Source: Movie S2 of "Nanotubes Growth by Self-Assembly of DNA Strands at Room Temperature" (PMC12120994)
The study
A cell-free system with no organism. The authors mix five short synthetic DNA strands, designed to form a double-crossover tile that can join to others through sticky ends into tubes. They ask what the strands form when kept at constant room temperature without heating and slow cooling, and compare a sodium chloride buffer (TANa) with a magnesium buffer (TAMg).

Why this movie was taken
It shows the magnesium condition. The one-tile strands were kept in TAMg (40 mM Trizma base, 20 mM acetic acid, 12.5 mM MgCl2) at room temperature; the frames are labelled Day 10. One strand carries the dye Cy3, so bright signal in the single greyscale panel reports labelled DNA. The sample is imaged in bulk solution in a closed PDMS well between two coverslips, by fluorescence microscopy, and the video is described as real-time. Scale bar 10 µm. The strand concentration, frame interval and total duration for this movie are not stated.

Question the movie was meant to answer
After 10 days at room temperature in magnesium buffer, what do the labelled DNA assemblies look like, how are they distributed, and how do they move, if at all?

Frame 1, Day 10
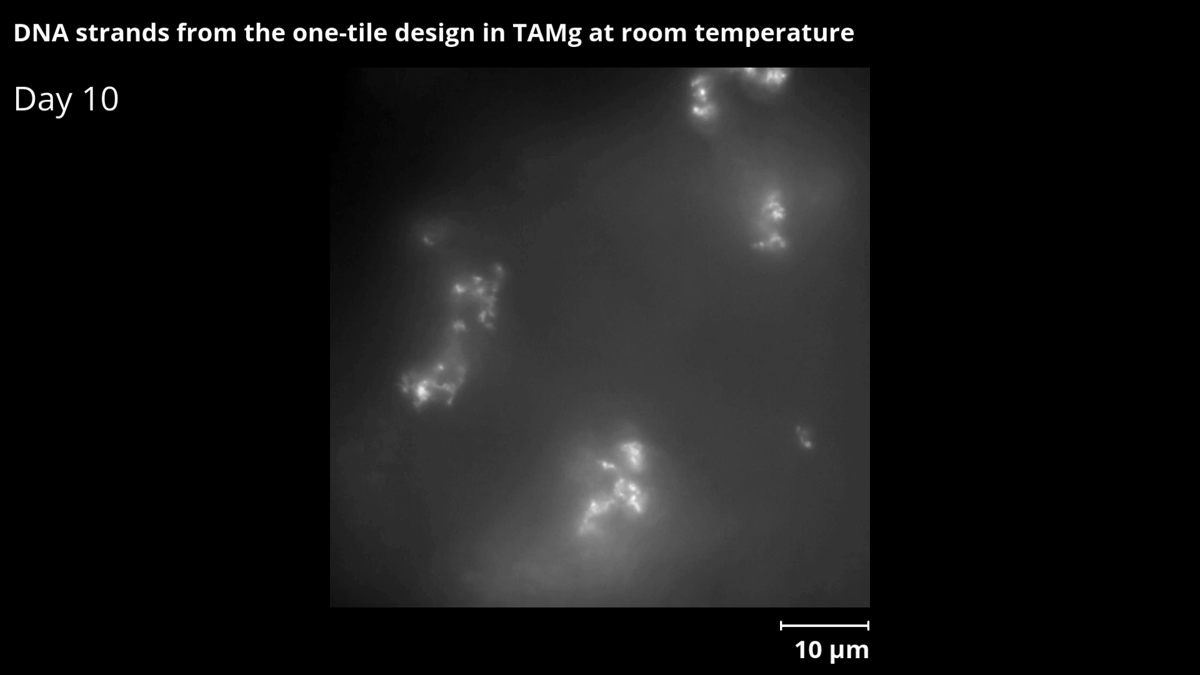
Five short DNA strands, one carrying Cy3, are meant to pair into a double-crossover tile: two parallel helices joined where strands cross between them. Sticky ends then link tile to tile, and the sheet's intrinsic curvature can close it into a tube, typically nanometres wide and microns long. Cations make this possible by screening the repulsion between phosphate backbones. Magnesium does so strongly and stabilises crossovers, which is why tiles are usually annealed in it: heat melts wrong pairings, and slow cooling lets tiles form before their weaker sticky ends join. Here the strands had no such help, so the movie tests whether they can correct mistakes at constant room temperature.

By Day 10 the labelled DNA has gathered into irregular clusters, from about 2 µm to roughly 18 µm long, with no long, straight tubes resolved. The clusters look like loose, branched chains of bright grains with gaps between them, suggesting that small assemblies stuck together rather than growing in order. Probably magnesium holds partial or mispaired contacts too firmly to rearrange: DNA origami kept at constant temperature in this same buffer also failed to reach its designed shape, which was attributed to kinetic trapping [PMC10656289]. Short tubes bundled inside the clumps cannot be excluded. The surrounding haze could be out-of-focus aggregates, unassembled strands, or both. One frame cannot show whether the clusters drift, flex or stay fixed.

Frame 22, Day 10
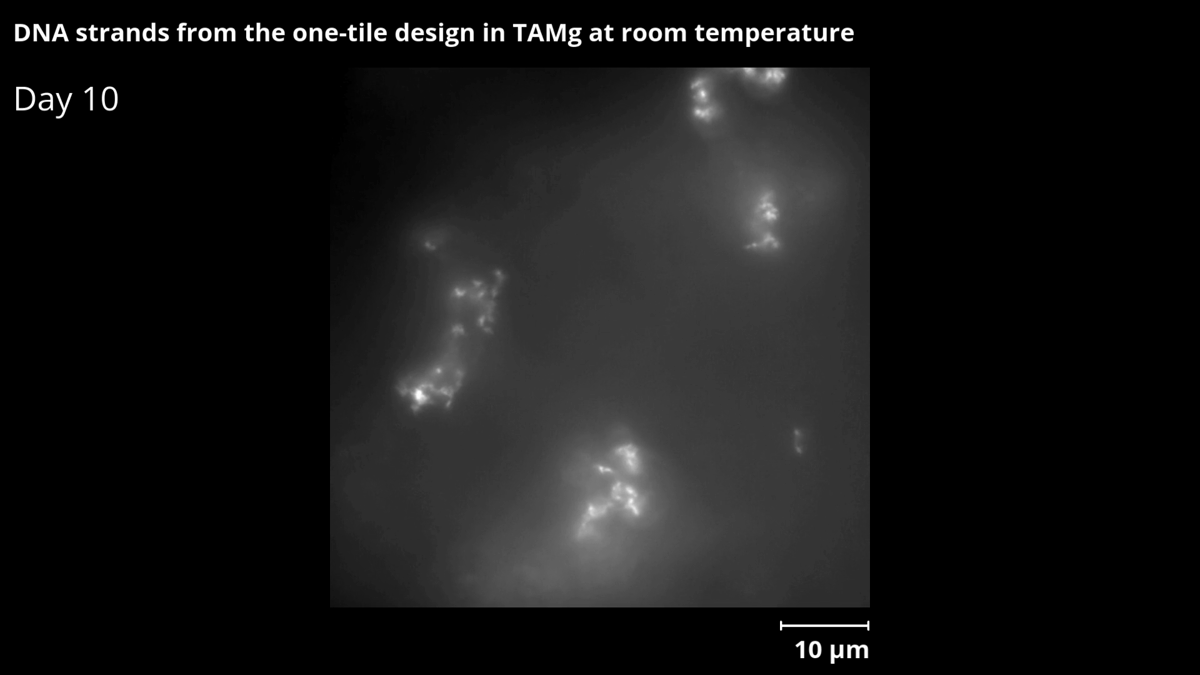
The DNA clusters are suspended rather than fixed to the glass, and they move as cohesive bodies: the upper-right one travels about 0.8 µm, the lower one and the left aggregate about half a micron, and the top-edge ones only a few tenths, while their bright grains keep nearly the same arrangement. Shifts differ between clusters, so stage drift alone does not explain them; thermal collisions with water, perhaps with slow flow in the well, probably do.

The smallest cluster, about 2 µm long, moves toward the large lower cluster by about 0.8 µm and swings from tilted to nearly upright, losing about a third of its peak brightness as it probably turns or leaves focus. Faster turning fits its size, because rotational diffusion falls steeply, roughly with the cube of size. In the long cluster on the left, the two lobes travel together with only slight changes in spacing, so they are probably joined by dim DNA, though tilting could also change that spacing. No cluster visibly merges, sheds pieces or extends a tube, consistent with contacts that persist on this timescale.

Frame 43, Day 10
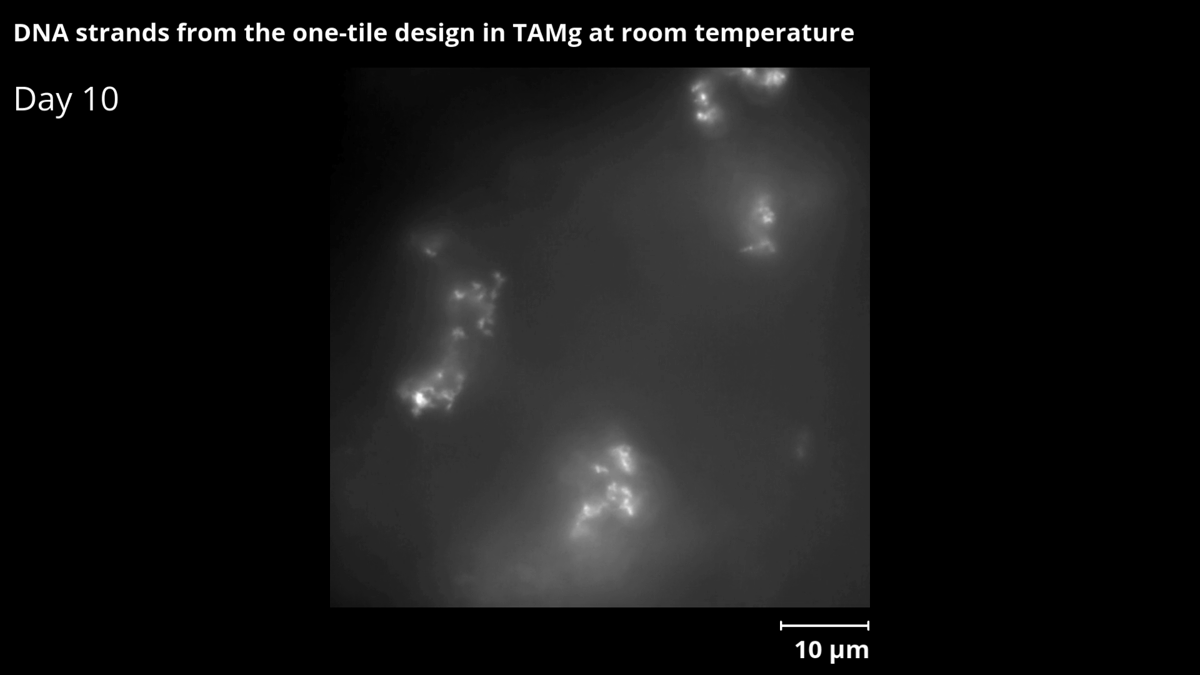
The smallest DNA cluster wanders out of the focal plane, which settles the earlier doubt about its dimming: it fades to a faint smear, losing about half its remaining peak, while neighbouring clusters stay bright. Bleaching should dim them all, so vertical diffusion or settling is the likelier cause; dissolution is less likely but not strictly excluded. It also shifts slightly away from the large lower cluster, so its earlier approach was probably random wandering rather than attraction.

The larger clusters again travel only about half a micron, in different directions, as expected for bodies with greater drag. The lower cluster moves as one rigid body, its upper part, ring and arm all shifting by nearly the same amount. The upper-right cluster softens in both its upper mass and its lower arm while keeping its grain pattern, so the whole body is probably moving slightly out of focus. The grains keep their neighbours, and no tube emerges, so the contacts holding these aggregates together outlast the thermal jostling over this interval.

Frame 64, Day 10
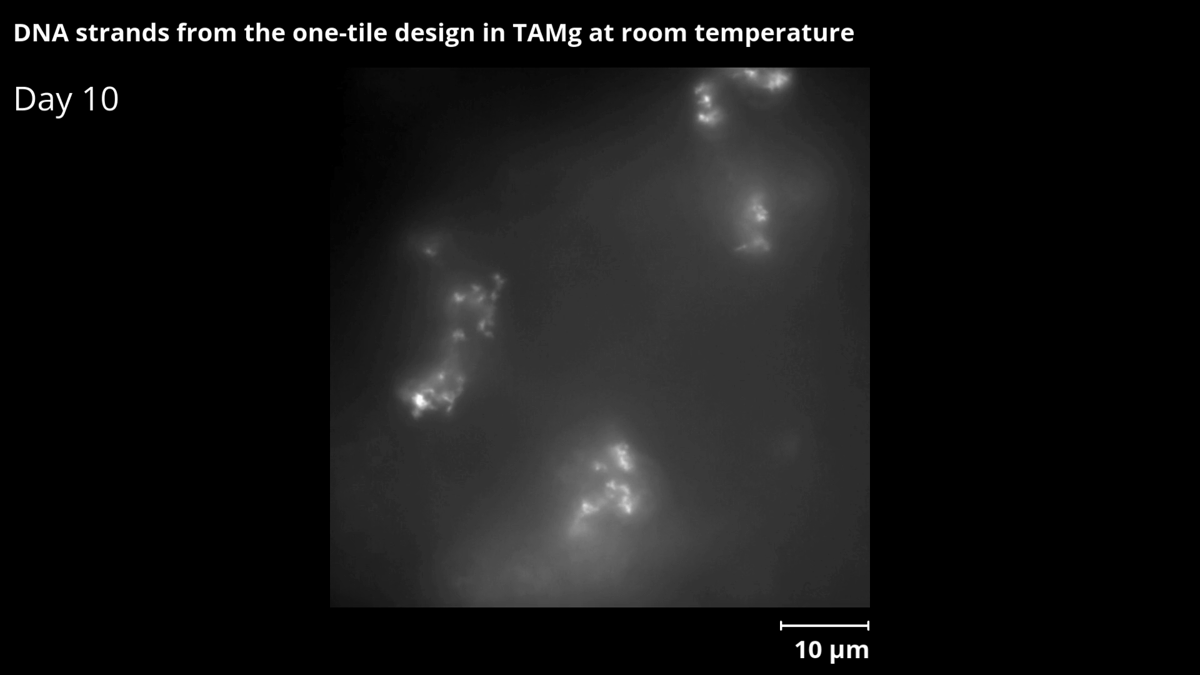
The smallest DNA cluster keeps diffusing away from the focal plane. Its remnant fades further and broadens into a diffuse patch while shifting about 1.3 µm back toward the large lower cluster. Broadening with fading is what defocus produces, and the continued dimming over these frames could reflect settling as well as chance. The sideways reversal supports random wandering over attraction.

The large aggregates move much less, and not together. The upper-right cluster shifts about 0.7 µm toward the left cluster and softens a little more, the top-edge clusters move by a few tenths of a micron the opposite way, and the left cluster hardly moves. Such unlike motions fit independent thermal diffusion better than one uniform flow. In the lower cluster, the main upper mass stays sharp while the trailing arm, the ring and especially the small separate grain beside that mass dim, so the body is probably tilting slowly.

Grains within each cluster keep their neighbours, with no visible merging, shedding or tube growth. The magnesium-stabilised contacts probably hold, although rearrangements below optical resolution would go unseen.

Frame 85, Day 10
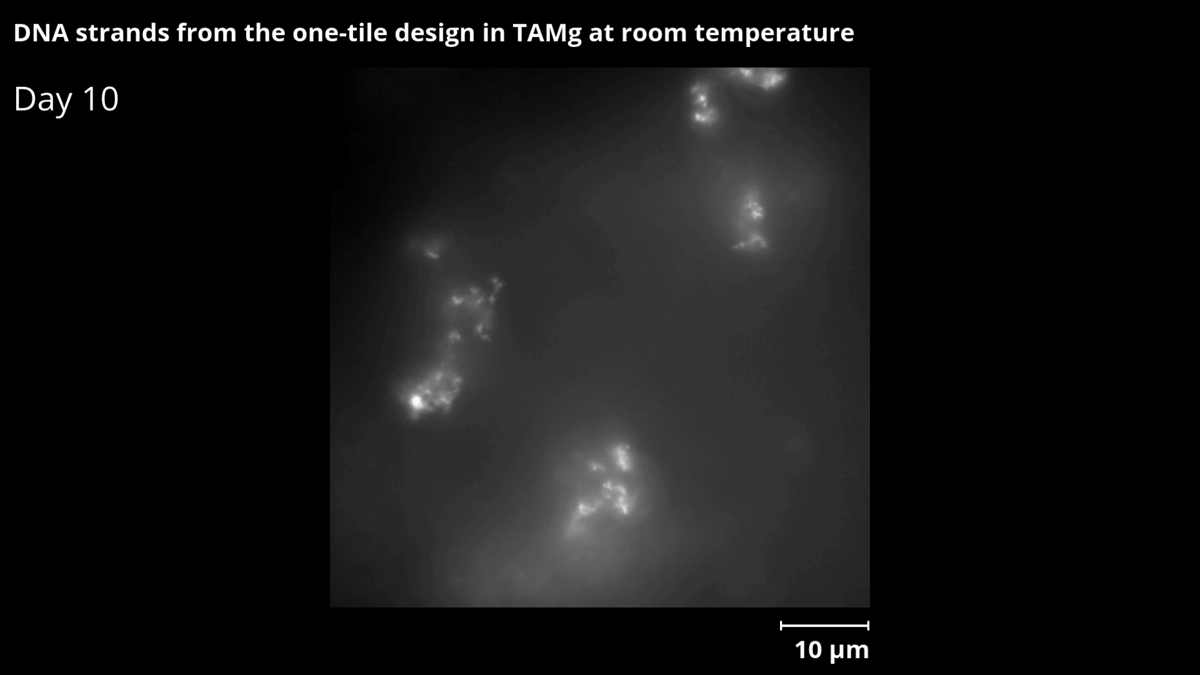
The left DNA aggregate turns slightly instead of being carried along whole: its faint outlying patch moves about 0.4 µm toward the upper-right cluster's side, while its two main lobes move about 0.3 to 0.4 µm mostly the other way. The grains of the main lobes keep their order, as expected for slow rotation or bending of a loosely connected body. Whether the outlying patch is tethered remains uncertain. That patch sharpens, the lower lobe's brightest grain becomes rounder, and faint fragments appear in the gap between the lobes, probably through tilting into focus; no incoming DNA is seen that would indicate growth.

The top-edge and upper-right clusters both shift by about half a micron, largely toward the left aggregate, so weak flow or drift may add to thermal motion. The upper-right cluster regains some of its sharpness. The lower cluster's upper mass stays nearly still while its ring and arm swing slightly outward.

The smallest cluster moves about 0.9 µm back away from the lower one, again arguing against attraction. It tightens and brightens for a moment before blurring again, as expected if it wanders up and down through focus rather than only settling or dissolving.

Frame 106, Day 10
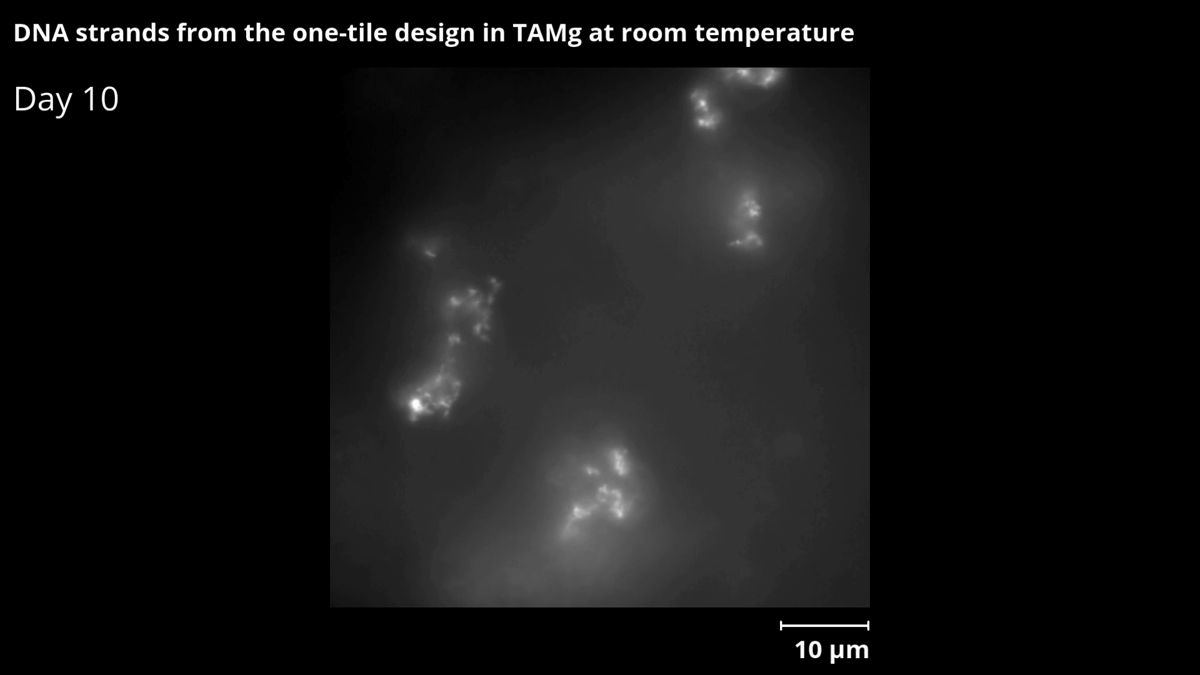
The magnesium-held DNA aggregates keep jostling as intact bodies, now with some shared motion. The lower, upper-right and top-edge clusters all shift by a few tenths of a micron to about 0.7 µm, largely toward the left aggregate's side, which strengthens the case for weak flow or drift beneath thermal motion. It cannot explain everything: the left aggregate's main lobes barely move that way, and the small cluster beside the top-edge one moves about half a micron inward from the edge. The line between that cluster's two main grains turns by roughly 10° while their spacing stays near 2.1 µm, as expected for a stiff body rotating rather than stretching.

In the left aggregate, faint signal between the two lobes becomes somewhat easier to follow, supporting a dim DNA bridge that is turning into focus rather than newly forming. The lower cluster moves almost as a unit, its grains softening slightly, probably from a small focal shift. The smallest cluster is now almost lost to defocus. No lasting merger, breakage or tube growth appears, so the clumped state persists.

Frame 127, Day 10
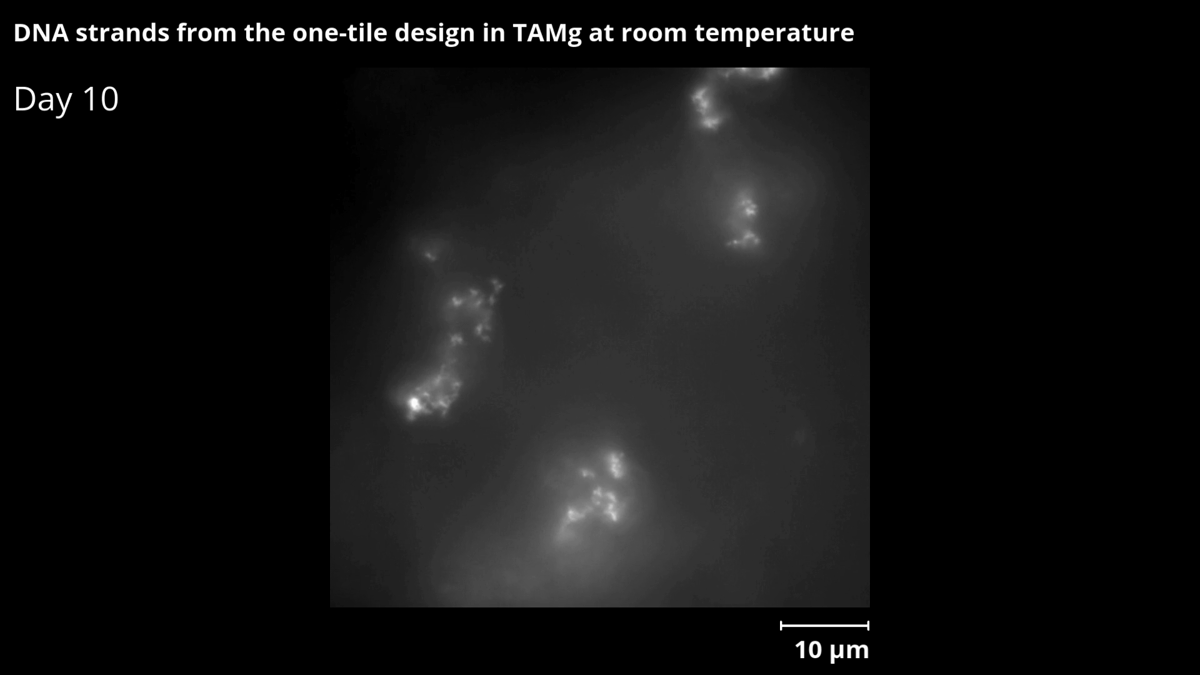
The magnesium-held DNA clusters keep drifting and tilting as cohesive bodies, but the pair at the top edge now looks connected. As the outer cluster slips about half a micron out of view, the smaller one beside it changes from a row of separate grains to a curved chain: its middle grain fades while the grain nearest the edge brightens, so it is probably turning through the focal plane. Faint signal nearly closes the gap between the pair. Turning could bring an existing bridge into focus, so my treating them as separate may have been wrong; projection overlap or new sticking remains possible.

The lower and upper-right clusters drift by about 0.6 and 0.4 µm, respectively, toward the left aggregate, again suggesting weak flow. The left aggregate does not follow: its two lobes shift slightly in opposite directions, continuing its slow rotation or bending.

The smallest cluster moves more than a micron away from the lower cluster and becomes somewhat brighter again as a faint round patch. Recovery of signal favours a return toward focus over dissolution, and shows that it has not simply settled away. No shedding or tube growth is seen.

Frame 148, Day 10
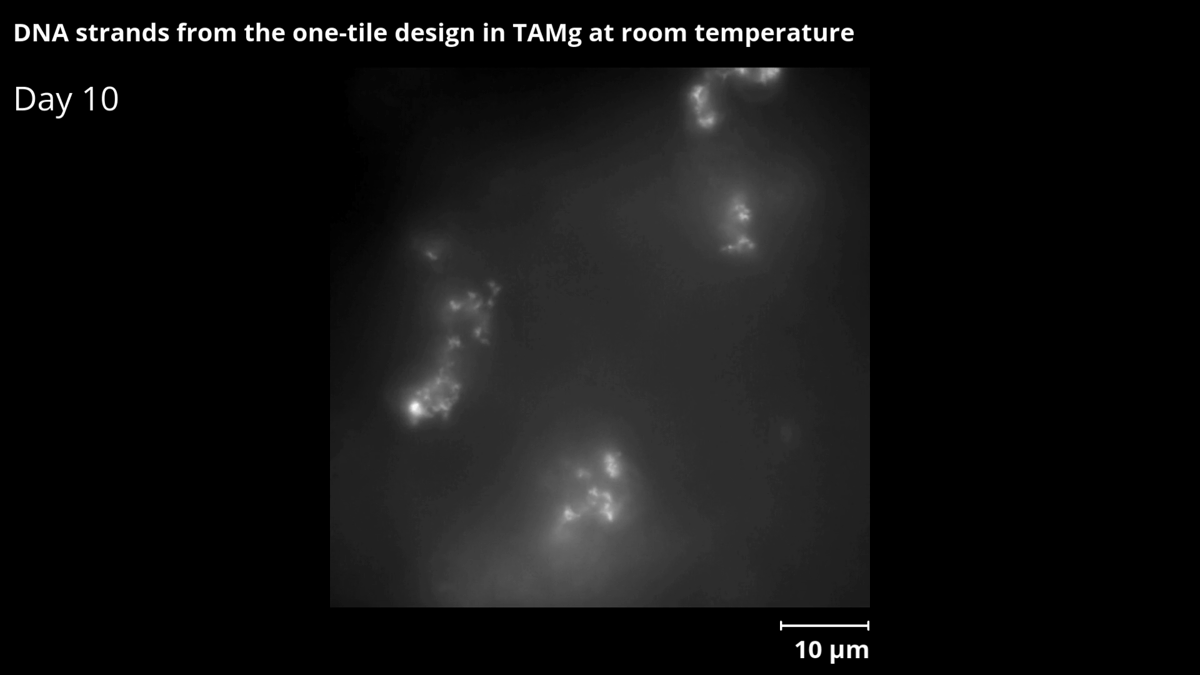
The DNA aggregates continue to drift as cohesive bodies, and the left one gives better evidence that its two lobes are joined: both slide roughly half a micron away from the outlying patch, with the dim bridge between them persisting. The patch barely moves, so it is either separate or held by a flexible or tilting link.

The upper-right cluster moves nearly a micron diagonally without changing its grain pattern, and the lower cluster about half a micron, again toward the left aggregate's side. This fits weak flow added to thermal motion. The lower cluster's arm loses its trailing tip to blur, and the left aggregate's brightest grain becomes rounder, probably through tilt or focal shift.

At the top edge, the outer cluster slips partly back into view while faint signal still nearly reaches its neighbour, favouring a link over brief overlap. The smallest cluster wanders about 1.6 µm back toward the lower one and grows slightly brighter, so it is still defocused but drifting back toward the focal plane. No visible rearrangement into tubes occurs.

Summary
Five DNA strands, one carrying Cy3, can pair into double-crossover tiles whose sticky ends link into tubes. Magnesium screens phosphate repulsion and stabilises crossovers, but without heating it probably also holds wrong or partial contacts too firmly to correct, as proposed for DNA origami in this same buffer [PMC10656289]. The clock reads Day 10 throughout, so only frame order can be given, and the clustering itself happened before filming.

From the first frame, the DNA forms irregular, branched clusters of bright grains, from about 2 to 18 µm long. They are suspended and move as cohesive bodies. From first to last frame, the upper-right cluster travels about 3.6 µm, the lower one about 3 µm and the smallest about 2 µm, all toward the left aggregate's side, while that aggregate shifts about 2 µm, mostly along its length. Weak, uneven flow plus thermal motion, with slow tilting or bending, probably explains this: the two farthest-moving large clusters keep their direction more than free diffusion would, while the smallest reverses repeatedly. The smallest also leaves focus, briefly sharpens, nearly vanishes and then partly brightens again, so it is wandering in depth rather than dissolving. No lasting merger, breakage or tube growth is seen.

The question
After 10 days in magnesium buffer, the labelled DNA appears as sparse, separate, irregular clumps, with no long, straight tubes resolved. The first frame shows this best, and the last shows the same form. The clumps drift slowly by a few microns, tilt or bend slightly and largely keep their grain order; the smallest also leaves focus, as the first three frames show.

The companion movie of the sodium buffer at Day 10 looks quite different: many thin, bending tubes fill the field, some over 10 µm long. The contrast supports buffer-dependent clumping, though the two movies alone do not show that every other condition matched.

The movie answers clearly for appearance and motion, but only partly for distribution, since it covers one small field and one focal region. It cannot show how the clumps formed, or whether tiles or short tubes lie inside.

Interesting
1. Clusters consist of discrete grains whose neighbours persist. Small assemblies may have formed first and then stuck together. Moderately unsure, because overlap in projection can also make grains. Atomic force or electron microscopy, and imaging from the first hours, could test this.

2. Dim signal links the left aggregate's lobes and, later, the top-edge pair. These could be thin, flexible DNA connections. I am fairly confident for the lobes, which travel together at nearly constant spacing, but less so for the pair, where turning, overlap or new sticking remain possible. Confocal stacks, or tracking relative motion while gently changing flow, would distinguish these.

3. Haze surrounds the clusters, most strongly the lower one. It may be out-of-focus aggregate or a loose shell of unassembled strands; I favour defocus, with low confidence. Confocal sectioning would separate them, and photobleaching recovery would show whether strands exchange. Slowly warming the sample would test whether the contacts are trapped and can rearrange into tubes.

